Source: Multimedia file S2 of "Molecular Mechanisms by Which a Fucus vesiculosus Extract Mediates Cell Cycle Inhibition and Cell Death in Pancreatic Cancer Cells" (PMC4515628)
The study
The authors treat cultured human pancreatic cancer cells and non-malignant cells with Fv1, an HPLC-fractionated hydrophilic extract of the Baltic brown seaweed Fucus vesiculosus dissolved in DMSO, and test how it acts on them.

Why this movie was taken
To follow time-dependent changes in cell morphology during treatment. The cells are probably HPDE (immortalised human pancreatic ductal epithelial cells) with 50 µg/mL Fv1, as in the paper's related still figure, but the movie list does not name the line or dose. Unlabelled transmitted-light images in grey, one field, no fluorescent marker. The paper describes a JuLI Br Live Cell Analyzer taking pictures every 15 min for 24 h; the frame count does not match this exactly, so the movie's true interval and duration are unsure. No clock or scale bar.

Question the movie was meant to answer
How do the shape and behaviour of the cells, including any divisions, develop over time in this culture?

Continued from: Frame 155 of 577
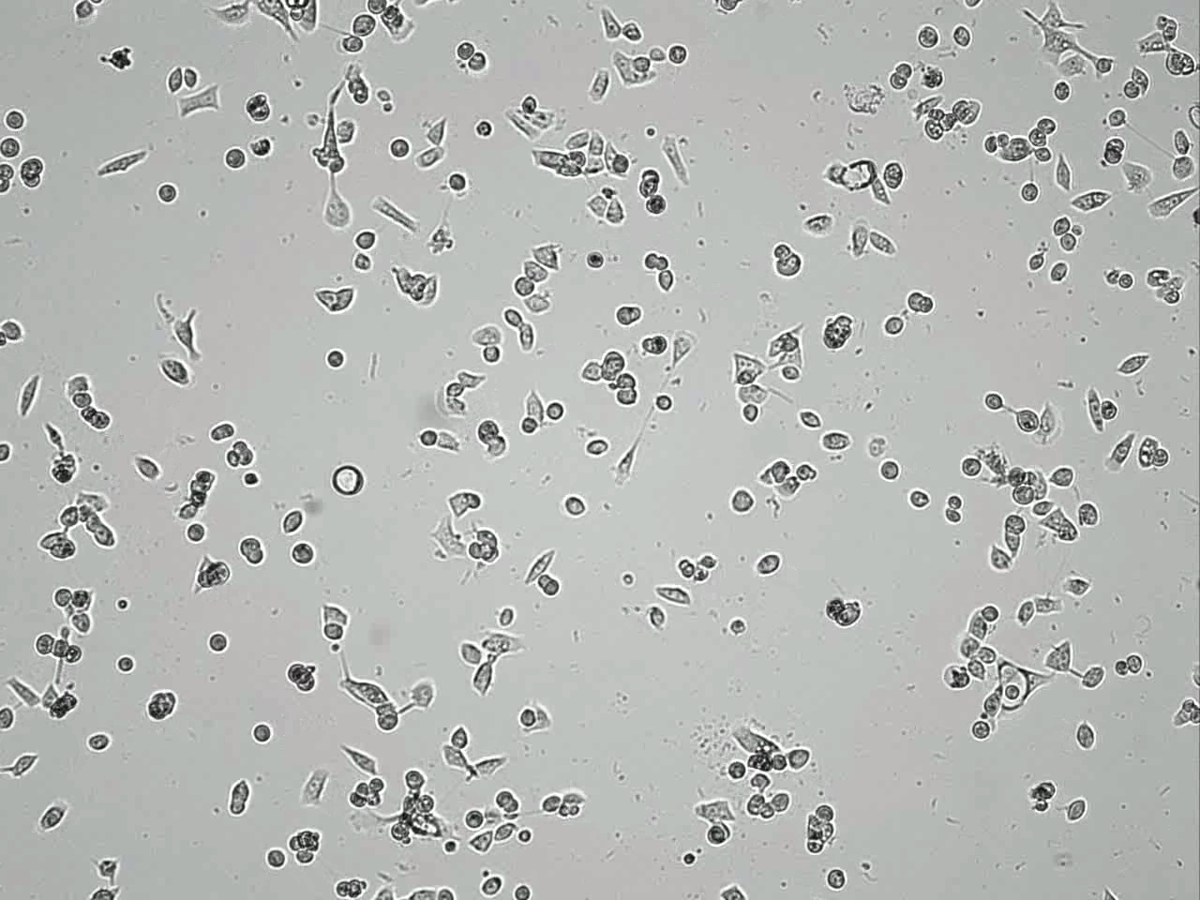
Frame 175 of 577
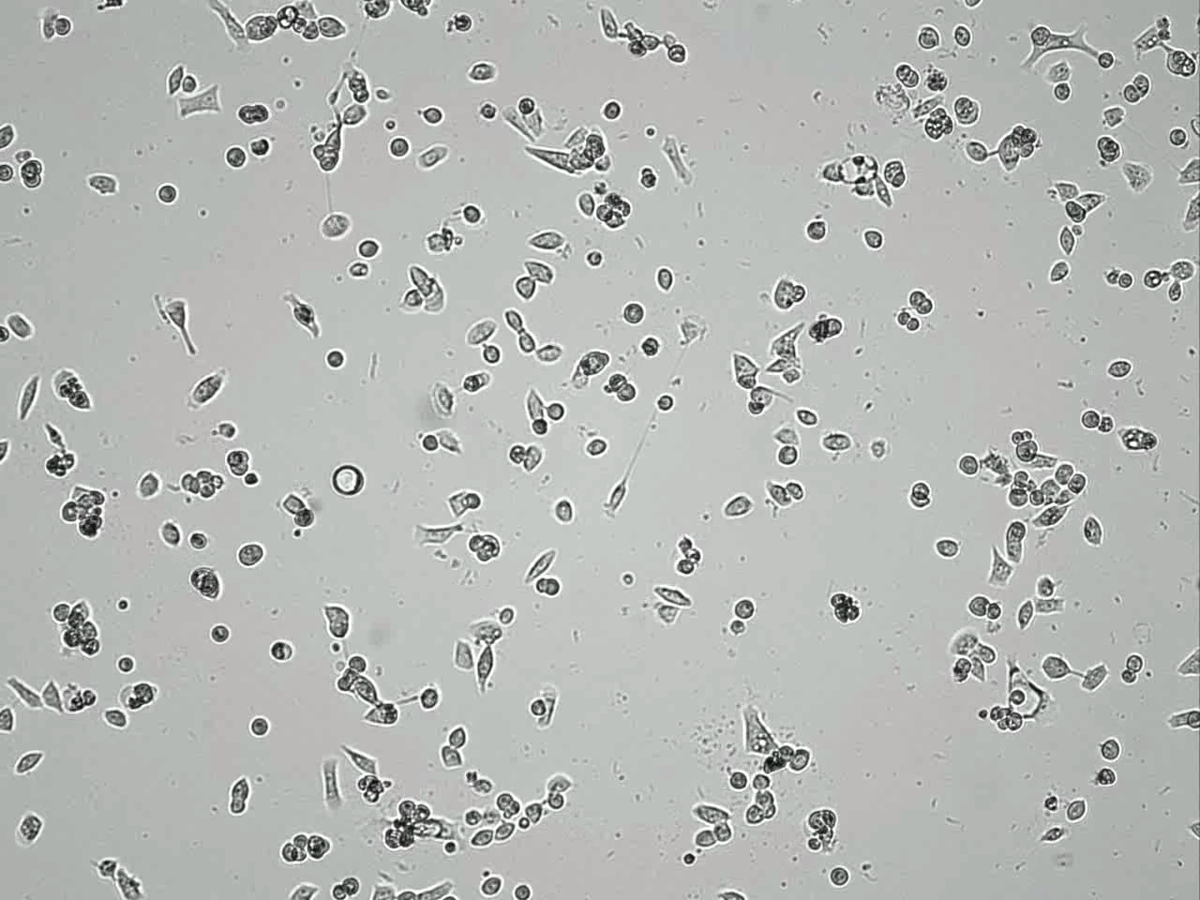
The cells round up and respread without dividing, which weakens rounding alone as a sign of mitosis. Below the curled remnant, a spindle cell gathers into one smooth sphere, stays round only briefly, then flattens into a single spindle again. A nearby spread, angular cell darkens and compacts, then extends ragged tips at both ends. Adhesion loss and cortical contraction probably drive both cycles.

Clumping is similarly reversible. A dark, lumpy mass toward the lower left opens into several spheres that join an adjacent chain; one then seems to leave. This clump was probably an aggregate of living cells rather than one dying cell. A compact, beaded rosette nearer the centre remains ambiguous between tight packing and blebbing.

Near the middle, a long tether stays straight as its lower cell narrows and moves away, consistent with tension. At the debris clump, the smooth cell broadens further, supporting survival there. No completed division is secure.

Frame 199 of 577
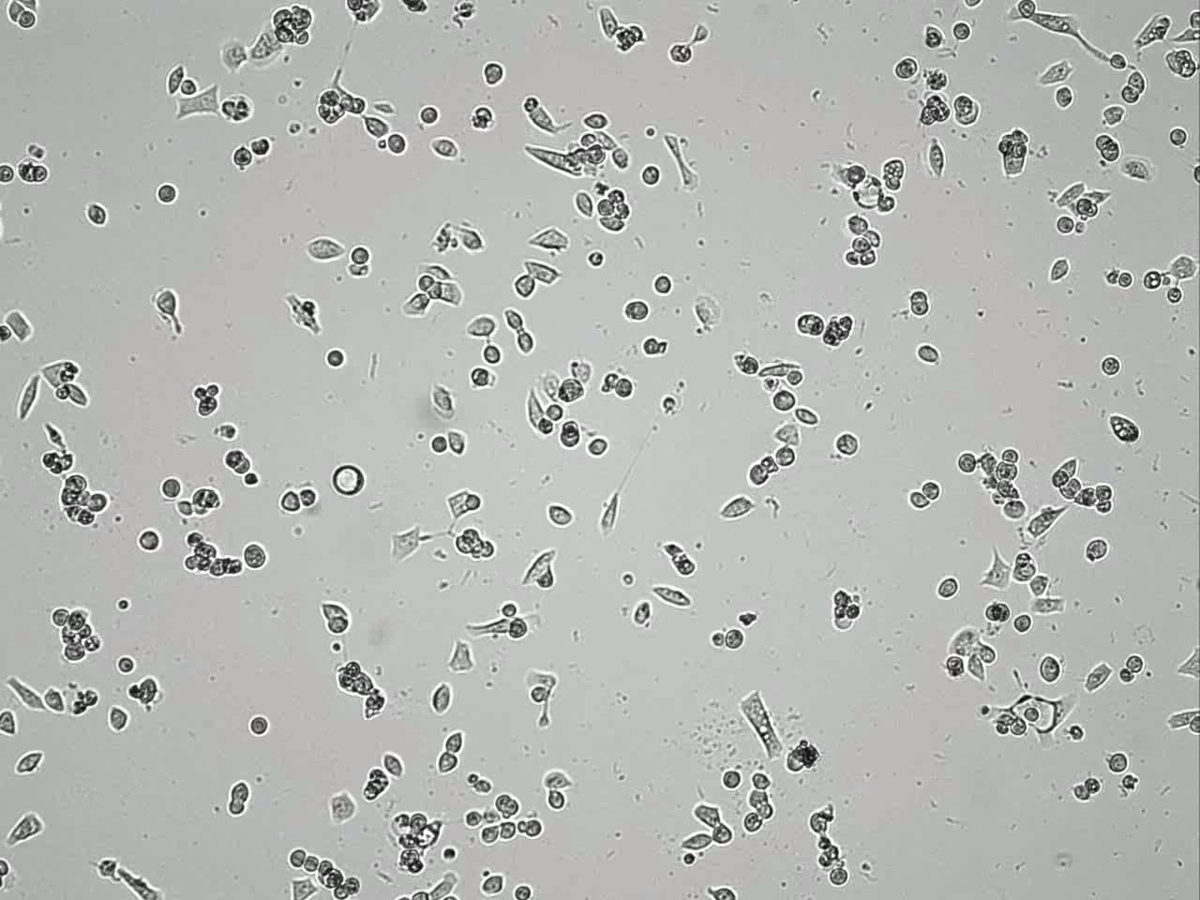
The cells remain contractile and motile, and tension is again breaking their links. The long tether near the middle loses its upper attachment: that cell becomes a free oval while the lower segment stays straight. Near the vacuolated host, a linked pair separates and one partner rounds up. The host spreads wider around its persistent inclusion.

Toward the left, the lone spindle lengthens, then collapses within a frame into a dark body whose knobs and lobes, up to about five, change position in every frame. That speed and irregularity mean violent cortical blebbing, as in apoptosis or after sudden detachment, and not orderly multipolar cleavage. By contrast, at upper right a smooth sphere splits into two equal halves, but the pair rolls away at once, so its outcome is unknown; cells rounded for mitosis evidently hold the plastic very weakly.

At the debris clump, the spread cell elongates despite its vacuoles while the adjoining spheres condense into a dark, ragged mass, so survival and probable death occur side by side. The beaded rosette shows a brief pale bubble, then its spheres become easier to tell apart, favouring a cell aggregate. A pale, thinly spread cell above it pulls in to a smaller rounded body; nothing yet shows that it is dying. The ghost remnant drifts out of the field, supporting passive transport.

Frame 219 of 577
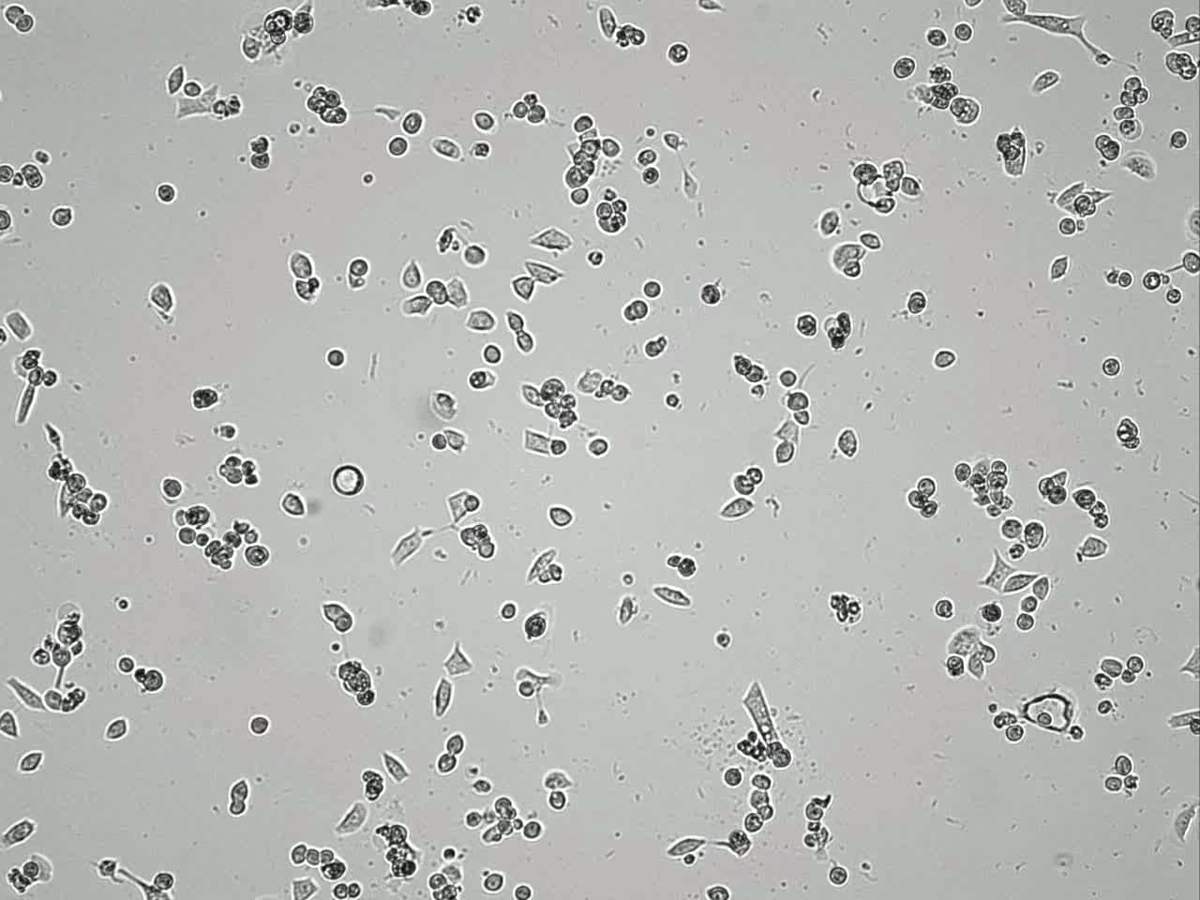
The cells shift toward contraction over this interval, and several spread shapes collapse without any secure division. In the upper centre a fan of elongated cells holds its form, then gathers abruptly into a compact column of spheres, probably as adhesions fail under actomyosin tension. The taut tether near the middle is gone.

On the left, the lobes of the blebbing cell draw back into one compact, lumpy body that no longer spreads, as expected after apoptotic-type blebbing or failed recovery from detachment. Below the centre, an elongated cell pulls in its long end under the sphere attached to it, so the large dark sphere that results is two overlapping cells and need not be a mitotic one.

The vacuolated host loses its arms and a neighbour's link, then tightens into a thick-rimmed ring around its inclusion, so it is still contractile. At the debris clump, the dark mass spreads along the vacuolated cell's lower end, then opens into several bodies. Its death is therefore less certain than I suggested. A small cluster nearby loses a clear bubble, probably a retracted or burst bleb.

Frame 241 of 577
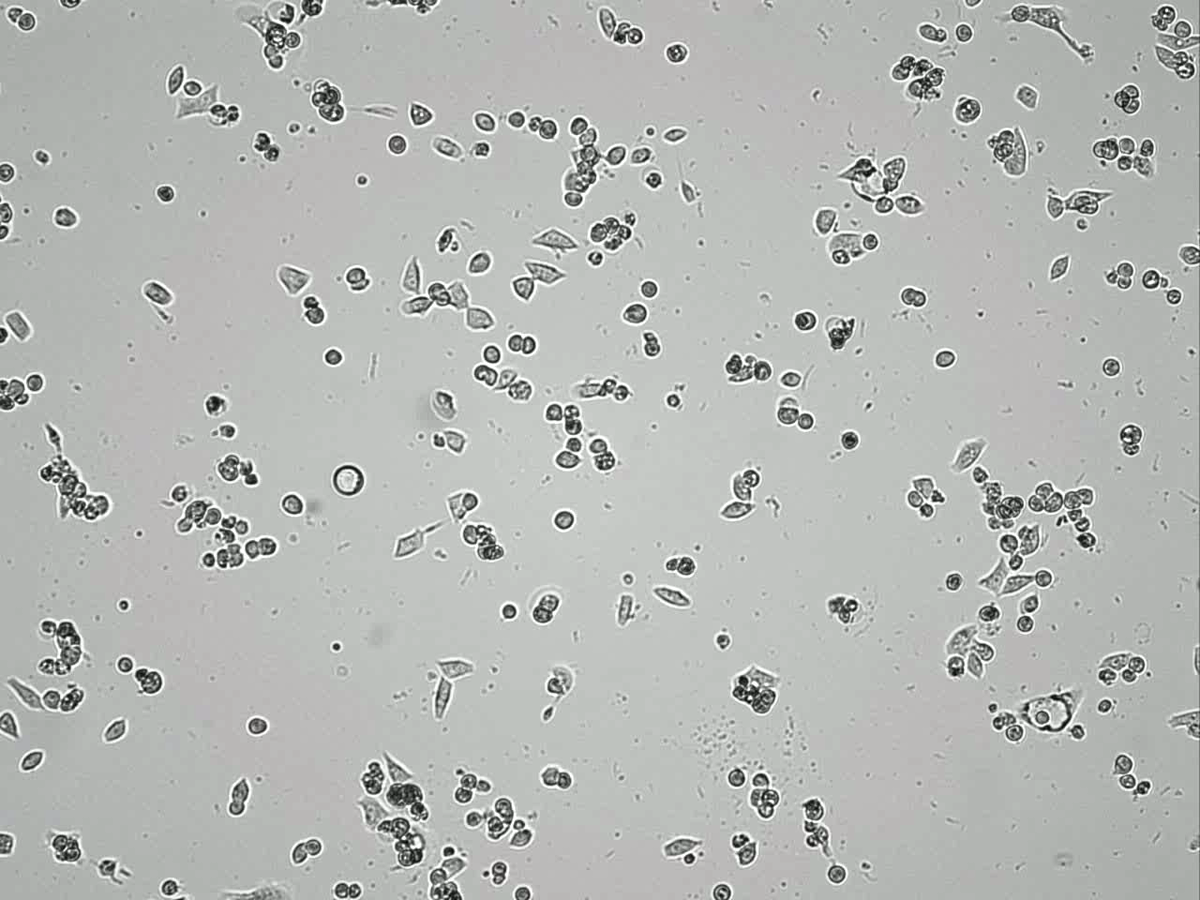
The cells are held more firmly to each other than to the plastic, so a whole aggregate can travel. A clump left of the lower centre holds its place, gathers in a few spheres above it, then moves as a unit to a pair of spread cells, presses against them and moves on to a group below. Each leg takes only one to a few frames, which suggests weak adhesion plus drift or rolling, although the change of direction could mean pulling by unseen tethers. The pair stays spread where it was.

At the debris clump, the long vacuolated cell widens at its upper end, then abruptly pulls up its lower end with the dark bodies still attached. The granules stay behind on the substrate, so this is probably contractile rear release by a living cell.

The large dark sphere below the centre separates into two overlapping bodies: a dense sphere and a vacuolated cell that pushes a pale, crescent-shaped lamella out around them. This is a living cell respreading under its companion, and argues against both mitosis and ballooning. The vacuolated host re-extends pointed corners. No division is secure.

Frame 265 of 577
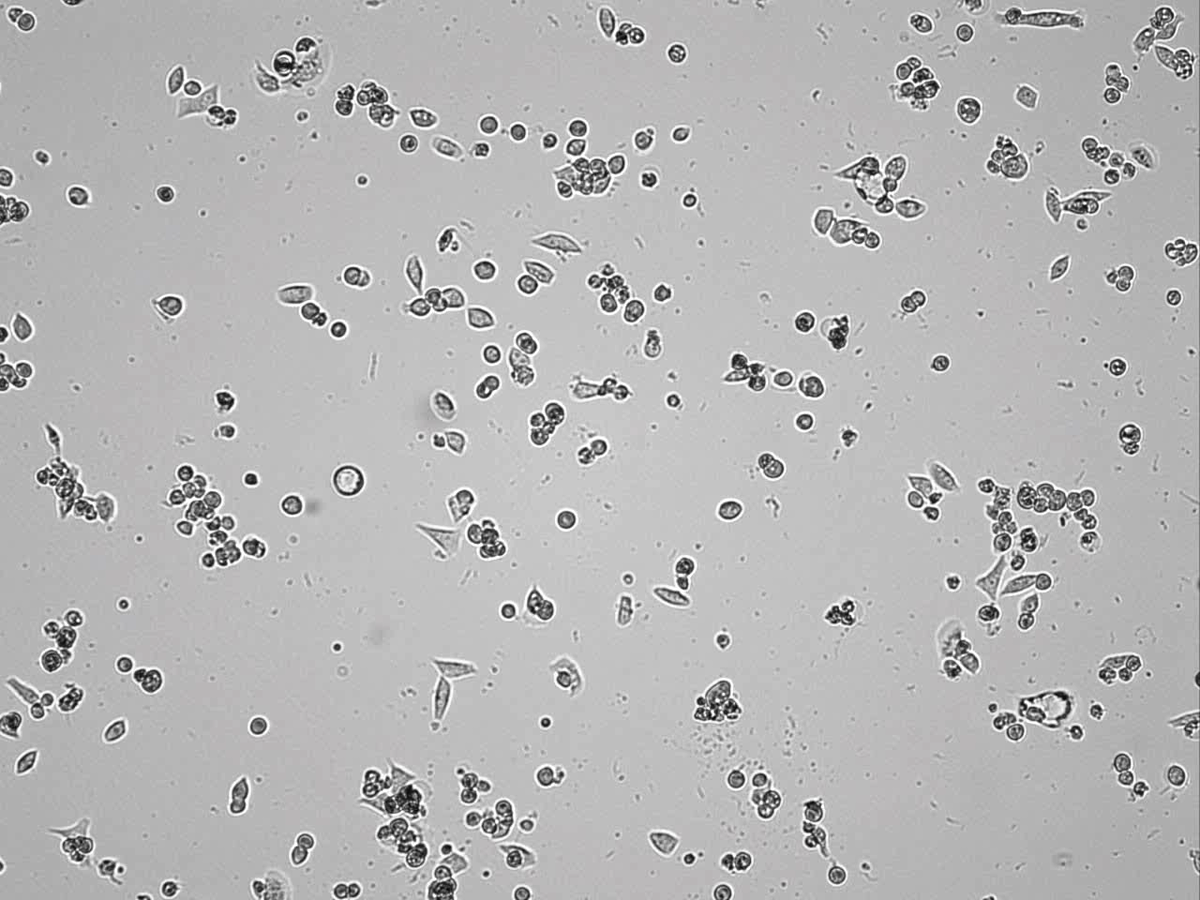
The cells still have the machinery to spread, and several convert tension back into thin lamellae. Left of the lower centre, a spindle cell tethered to a neighbour by a taut strand first shortens, then loses the link and flattens into a three-cornered shape, as expected when released contractility lets new adhesions form. In the upper left, a cell in a compact clump extends a broad, granular lamella around its rounded companions.

The vacuolated cell below the centre, still beside its dense companion, draws out a pointed tip while its lamella swings around the pair, so it is actively exploring the plastic.

Contacts remain reversible: a central chain briefly includes a pale, frothy cell, then separates into a tight group and a pair. At the debris clump, the vacuolated cell pulls away again, carrying its dark bodies and leaving the granules. The vacuolated host tightens, and its round inclusion is pressed to one end of the cavity but can still be traced, so it has not been digested. No division is secure.

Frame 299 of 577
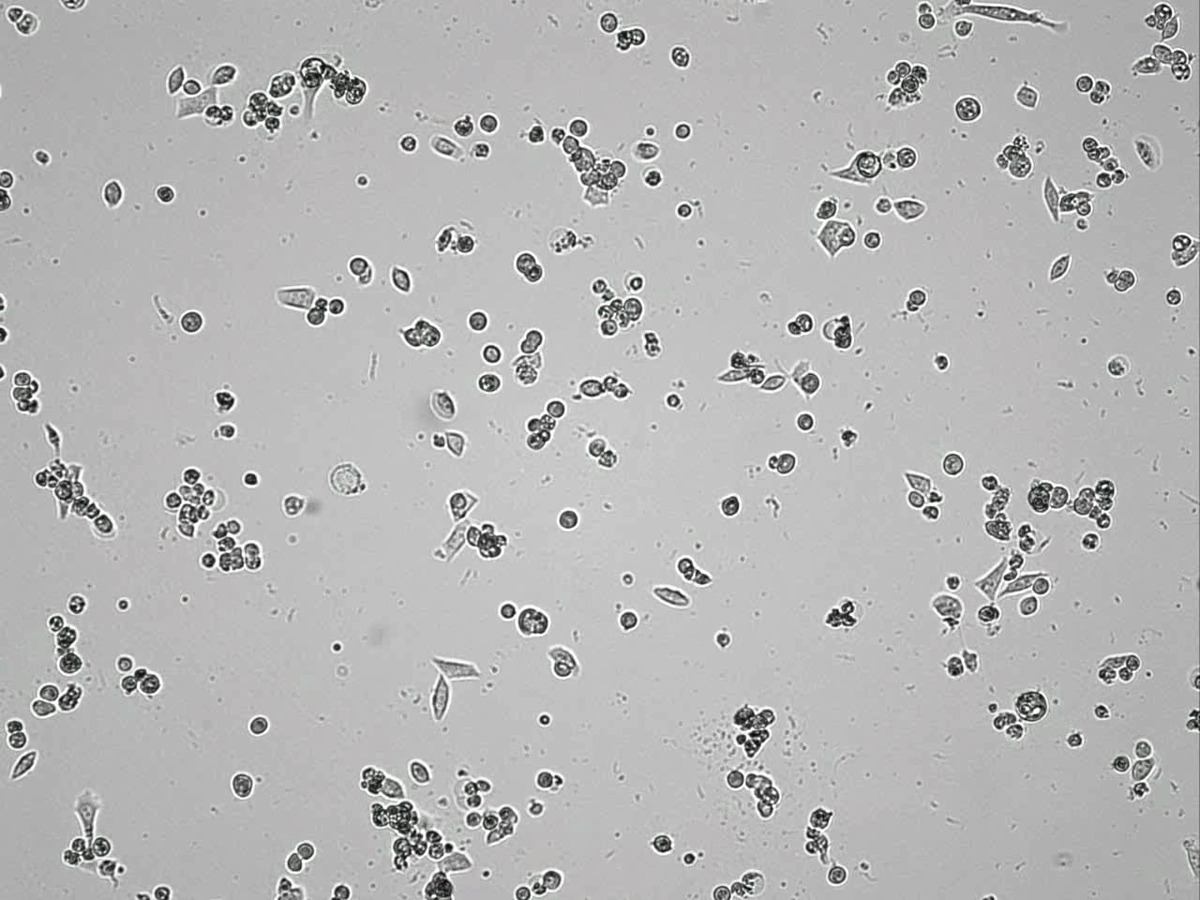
Individual cells are now dying while their neighbours stay motile. In the upper centre-left, a lone spindle cell shortens, rounds into a dark sphere, then becomes a pale, bubbled envelope with fragments beside it. That order favours apoptosis-like blebbing followed by loss of membrane integrity, and it was not mitosis.

A large, isolated sphere with a clear vacuole holds steady for most of the interval, then loses its sharp rim within about four frames and ends as a pale, granular ghost. Its membrane probably ruptured and its contents escaped. Vacuolation can therefore be tolerated for a long time yet still precede death, though causation and any role of Fv1 remain unproven. The vacuolated host toward the lower right keeps its cavity and inclusion until late, when the cavity becomes partitioned and the whole cell contracts into a dense sphere; its fate is undecided.

Elsewhere, the broad upper-left lamella narrows to a stalk beneath clumped cells. The teardrop cell that had sat against the curled remnant rounds up and moves off it, leaving that old strand exposed. A lower-left cell still extends a long process. No division is secure.

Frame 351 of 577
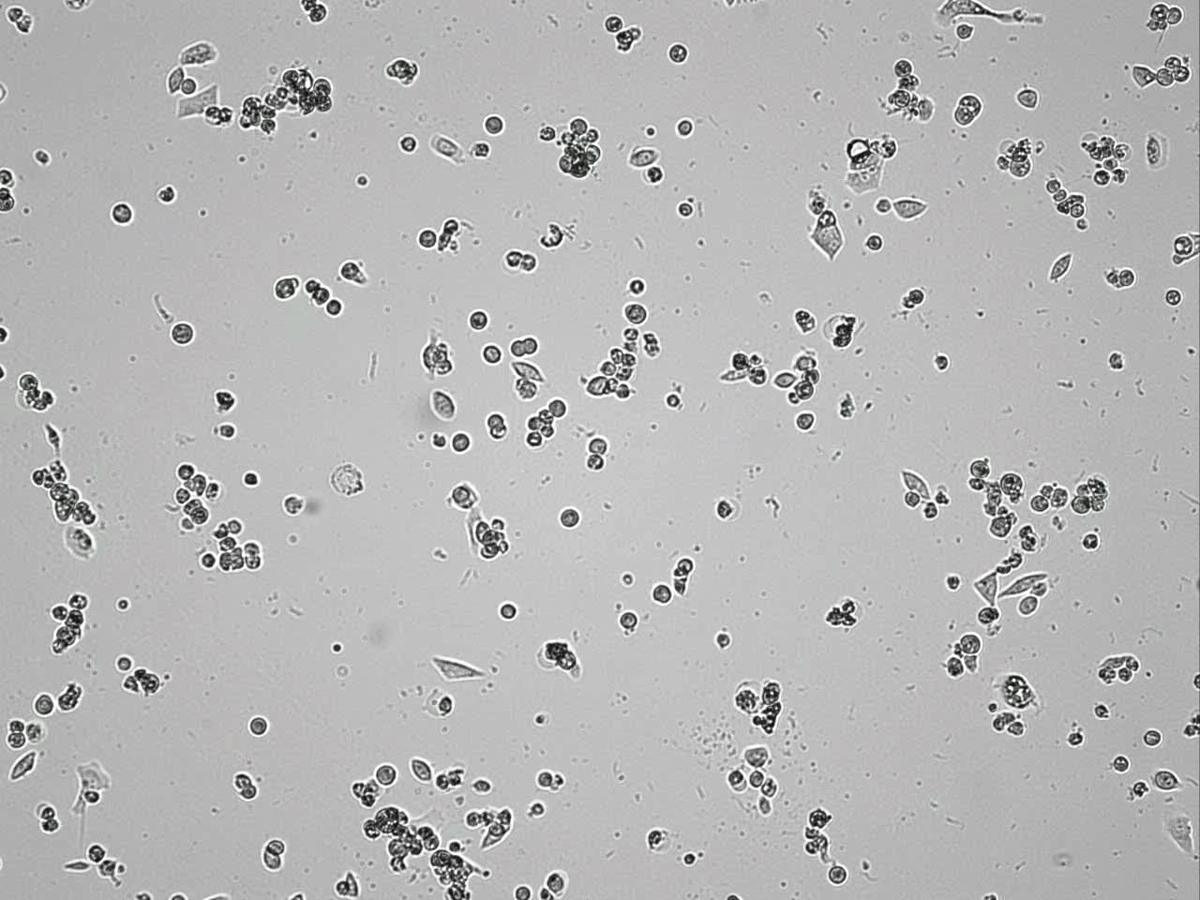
The cells lose more of their spread shape, mostly through contraction. The centre-left spindle beside three small companions holds its form, then rounds abruptly at the end, and the upper-centre island retracts its last lamella and packs into a rosette, so cell-cell adhesion outlasts grip on the plastic.

Cytokinesis again fails. A nearby three-cornered cell rounds up, elongates and pinches deeply into two equal lobes joined by a neck, then the lobes flow back together and it is one sphere again within about eight frames of starting to furrow. The neck is visible throughout, so this is clear furrow regression and not two cells meeting. A smooth sphere above it becomes two-lobed much more slowly and ends as an unequal touching pair, one member holding a clear vacuole; overlap or a bulging vacuole is as likely as division.

The ruptured granular ghost never recovers, supporting death, and the bubbled cell above shrinks to a crescent-shaped remnant. In contrast, the vacuolated host, a dense sphere at the start, flattens into a many-vacuoled body and ends with a thin skirt around it, and another vacuolated cell at upper right spreads a broad, granular lamella beside its clear cavity, so vacuolation can coexist with active adhesion.

